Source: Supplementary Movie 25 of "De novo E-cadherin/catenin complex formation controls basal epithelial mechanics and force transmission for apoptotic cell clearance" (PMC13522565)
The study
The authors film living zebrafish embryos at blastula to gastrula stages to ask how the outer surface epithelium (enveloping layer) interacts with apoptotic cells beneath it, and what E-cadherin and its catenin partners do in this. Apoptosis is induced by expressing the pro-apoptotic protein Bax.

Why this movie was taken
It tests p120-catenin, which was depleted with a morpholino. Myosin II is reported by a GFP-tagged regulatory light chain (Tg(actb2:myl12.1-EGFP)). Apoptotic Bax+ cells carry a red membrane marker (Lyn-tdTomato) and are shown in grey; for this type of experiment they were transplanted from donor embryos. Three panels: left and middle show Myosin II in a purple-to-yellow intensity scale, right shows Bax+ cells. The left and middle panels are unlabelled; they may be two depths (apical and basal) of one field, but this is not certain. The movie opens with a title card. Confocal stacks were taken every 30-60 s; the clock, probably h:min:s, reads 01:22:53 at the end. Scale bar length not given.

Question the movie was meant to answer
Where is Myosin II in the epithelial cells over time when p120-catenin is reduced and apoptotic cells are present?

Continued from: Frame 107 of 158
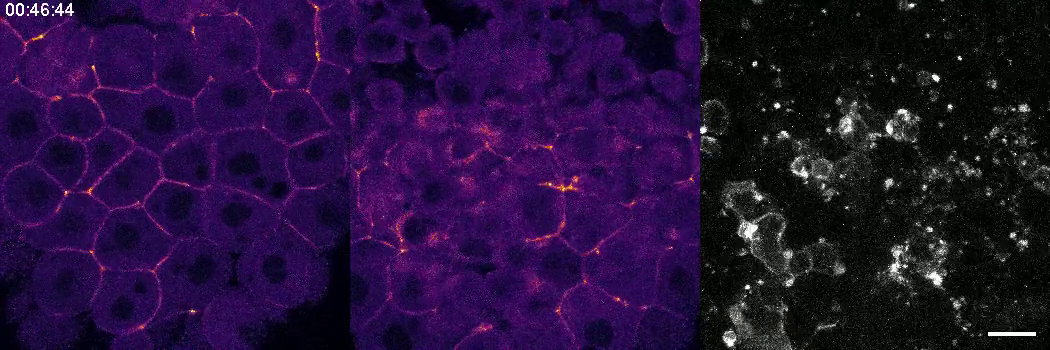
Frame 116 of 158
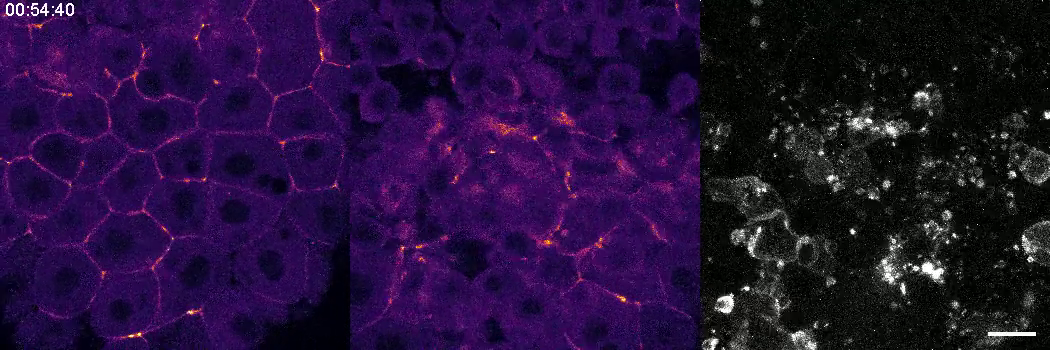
The p120-catenin-depleted epithelium moves its strongest basal Myosin II away from the central vertex and into broad cortical patches over apoptotic material. The vertex's foot loses its side arms from about 52:01 and is reduced to a short row of puncta by 54:40. Above it, a patch that appears around 50:15 persists and strengthens near a small Bax+ body, while another covers a bright fragment cluster. Lasting over four minutes, the first behaves more like a sustained contractile network than a brief pulse. Targets could activate RhoA locally, or p120-catenin loss could leave it poorly restrained. Patches missing at 48:30 are not evidence of disassembly, because rounded deep cells show the plane had dipped.

Lower in the sheet, the void is no longer distinct by 54:40. Strands beside it never close into a ring, so completed uptake is not shown. A bright body again lies within that Bax+ cell's outline at 52:01, then disappears, leaving overlap or internalisation open.

A granular Bax+ cell fades into pale profiles and small bodies, consistent with fragmentation. Superficial borders hold, and some branches brighten.

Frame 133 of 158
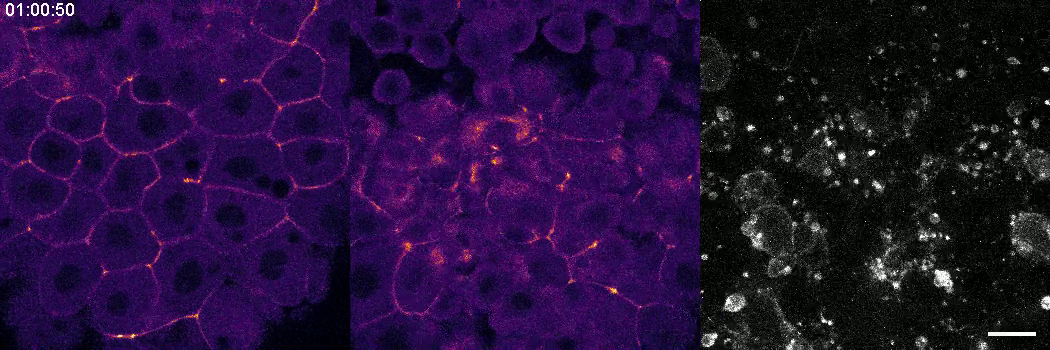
The p120-catenin-depleted epithelium keeps a contractile region over the apoptotic debris but rebuilds its internal structure within minutes. The basal patches become strands by 57:19, condense into an intense hook by 59:57, then open into an arch by 01:00:50. The region outlasts its strands, consistent with sustained, locally uneven RhoA activity. Beneath it, the bright Bax+ cluster separates into scattered bodies, with a pale profile under part of the arch. Contraction could disperse debris, but fragmentation or movement out of the plane could too. Elsewhere, Myosin II accumulates in a small patch by 59:57 and two compact patches by 01:00:50, near the edge of the large Bax+ cell; neither encloses a target.

At 58:12 a superficial cell that had lost its dark nucleus about eight minutes earlier gains a broad, intense Myosin II band across it. The band thins to a new border by 59:04 and a nucleus is visible again by 59:57, so this is almost certainly cytokinesis.

Superficial borders hold. The sharply rounded, reporter-free bodies in one cell have lasted since about 00:17–00:20, and one in a neighbouring cell is now dark and distinct beside a bright stretch of border. They could be vacuoles or phagosomes; their contents are not identified.

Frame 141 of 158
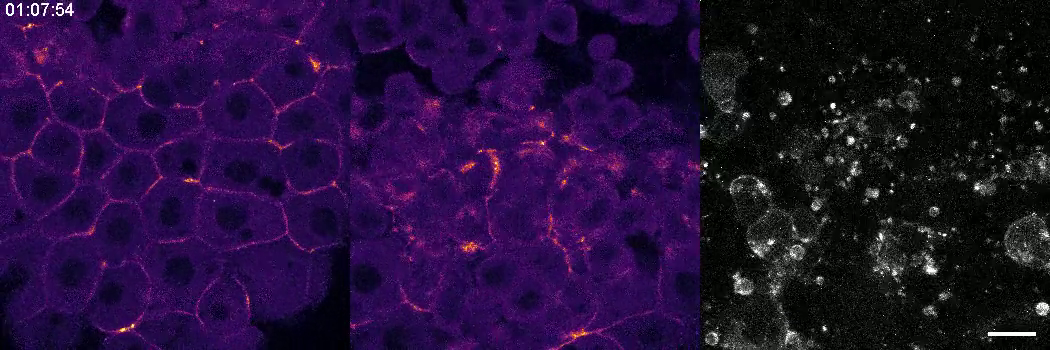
The p120-catenin-depleted epithelium again builds Myosin II next to apoptotic bodies without enclosing them. Under a border on the far side of the central arch, a faint patch lengthens and becomes intense at 01:03:29, about when a granular, round Bax+ body becomes distinct beside it. A matching myosin-poor hollow is clear by 01:04:22. The patch then broadens and disperses by 01:07:54, while the body remains. This fits a several-minute contractile response, perhaps RhoA-driven, that failed to complete uptake, although the body may only have entered the plane.

The arch breaks into foci, then becomes a curved strand continuous with a thin line over a superficial border, so this assembly now looks partly junctional. Puncta near a vertex gather at 01:04:22–01:05:15 beside a bright Bax+ mass as it dims and scatters. The patches near the large Bax+ cell give way to one compact focus.

Another epithelial cell divides: a broad Myosin II band spreads across the basal plane at 01:02:36, a new superficial border lies over it by 01:04:22, and a nucleus reappears beside it by about 01:06. This band needs no corpse to explain it. Superficial borders hold, and the reporter-free bodies remain, still without identified contents.

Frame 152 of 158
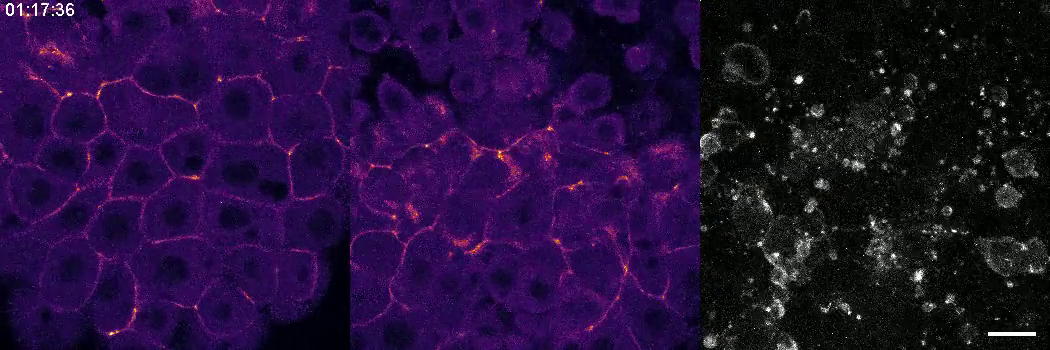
The p120-catenin-depleted epithelium now draws Myosin II partly around one target area. From 01:08:46 the compact focus near the large Bax+ cell extends into an arc, and by 01:09:39–01:10:32 the arc and a lateral border together enclose an oval, myosin-poor hollow. A pale Bax+ profile lies under part of it, and the brightest focus, at its base, overlaps a granular Bax+ body. The arc weakens from 01:13:11 and is gone by 01:14:57, while the focus spreads into strands and the granular body remains. This resembles a cup or a contraction that does not finish, although part of the outline is an ordinary junction.

Near the deep-cell boundary, a round Bax+ body is distinct from 01:12:18 and a Myosin II strand forms over it at 01:13:11; the strand later flares and breaks up, yet the body stays whole. A superficial patch intensifies by 01:11:25 over a pale Bax+ cell and fades over about six minutes; the sheet's tilt may expose basal cortex there.

One epithelial cell divides: a basal band bisects it at 01:14:04, Myosin II forms its superficial furrow by 01:15:50, and two nuclei are visible by 01:17:36. Lateral borders then fill the basal plane, so depth partly explains the thinner mesh.

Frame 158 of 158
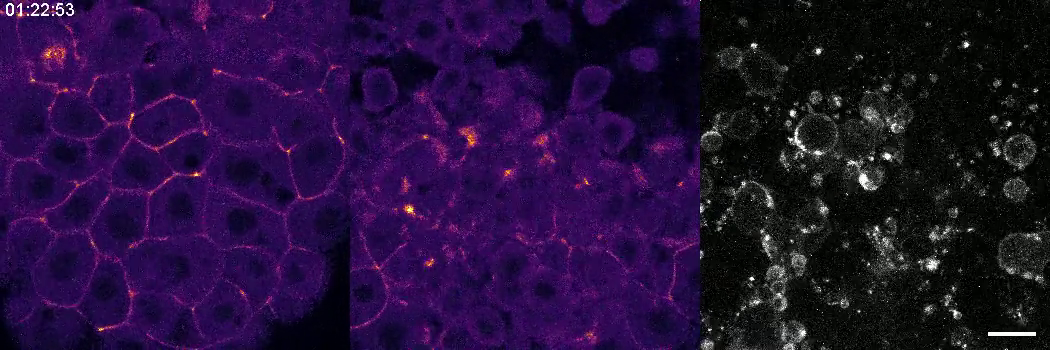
The p120-catenin-depleted epithelium ends the movie with its junctional network intact, a cell still dividing, and Myosin II assembling in patches over apoptotic cells. A superficial patch beside a pale Bax+ cell is weaker at 01:18:28, rebuilds as an arch and condenses by 01:22:53. Basally, the curved strands split into foci, then form a hook and a compact patch over a round Bax+ cell that becomes distinct from about 01:20:14. A focus beside the large Bax+ cell is strong at 01:18:28, weakens and returns by 01:22:00. Such recurrence fits pulses of RhoA activity, though RhoA is not reported here; several lateral borders leave the basal plane, so depth contributes too. In the superficial sheet, a wide cell whose nucleus had not been visible since about 01:13 pinches in at 01:20:14 and is split by a new Myosin II border by 01:21:07.

Across the movie, cell borders keep Myosin II for over 80 minutes and at least five epithelial cells appear to divide. A changing basal pool tends to lie over Bax+ material: after the first ten minutes, Bax+ signal under its brightest parts is roughly 1.2–1.4 times that at nearby positions. Only the small body at 05:17–06:10 is seen ringed. This supports local enrichment; without a p120-catenin-replete control, neither "de-regulated" dynamics nor failed engulfment can be attributed to the knockdown.

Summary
The enveloping layer is an E-cadherin-bonded epithelium that, in earlier work, clears dying cells with basal actin-driven protrusions. Here, with p120-catenin depleted, it keeps a continuous junctional network, with Myosin II along borders and at vertices from the first time point to 01:22:53. The longest-lived bright spots in the basal plane are mostly feet of these junctions, above all beneath one central vertex. Between them, a cortical pool keeps changing: fine mesh turns over within one or two minutes early on, and patches, arches and hooks lasting several minutes return over Bax+ fragments, most strongly after about 00:46. One small Bax+ body is ringed by Myosin II at 00:05:17–00:06:10, and at 01:09:39–01:12:18 an arc and a lateral border together outline a hollow beside a granular Bax+ body that remains afterwards. Completed uptake is not shown. At least five epithelial cells appear to divide (about 00:32, 00:58, 01:03, 01:14 and 01:20), so some broad bands are cytokinetic furrows. Local RhoA activation probably drives the patches, though no RhoA reporter was used.

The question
The movie answers this partly. With p120-catenin reduced, Myosin II occupies a lasting junctional pool, a shifting basal cortical pool of strands, foci and patches, and transient furrows in dividing cells. Frames 44, 107 and 158 show the first two most clearly; frame 144 shows the arc. After the first ten minutes, Bax+ signal under the brightest basal Myosin II is roughly 1.2–1.4 times that at nearby positions, so the association is real but loose: some sites had no visible Bax+ material, and contact was not shown to trigger assembly. Local enrichment is therefore supported. A companion movie of E-cadherin-depleted embryos also shows basal patches near Bax+ cells, but neither is a normal control. "De-regulated" dynamics, and any failure of uptake, cannot be assigned to p120-catenin loss without a matched control and full depth.

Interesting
1. Superficial epithelial cells contain sharply rounded, reporter-free bodies beside the nucleus, two of them in one cell from about 00:17–00:20 to the end, and one in a neighbour, dark by 00:58, beside a bright stretch of border. They could be phagosomes whose cargo label was lost, or vacuoles. I am confident they exist and last over an hour, but not what they are. PI3P, Rab7 or acidity reporters in full stacks, compared with embryos lacking Bax+ cells, would distinguish these.

2. Small Myosin II rings form and vanish within minutes (about 00:05, 00:14, 00:24 and 00:36), all in the same part of the sheet and perhaps in one cell. Only the first clearly holds Bax+ signal. They could be cups, blebs or macropinosomes. Confidence is high that they are real, low on identity. Faster volumes with membrane and actin markers would test this.

3. Apoptotic cells are linked by thin membrane threads that stretch, shorten and disappear (about 00:10–00:19, 00:35). Tethers might transmit epithelial pulling and gather corpses, or simply be left by fragmentation. Confidence is high for the threads, low for force. Laser cutting while imaging epithelial protrusions would show recoil and its source.

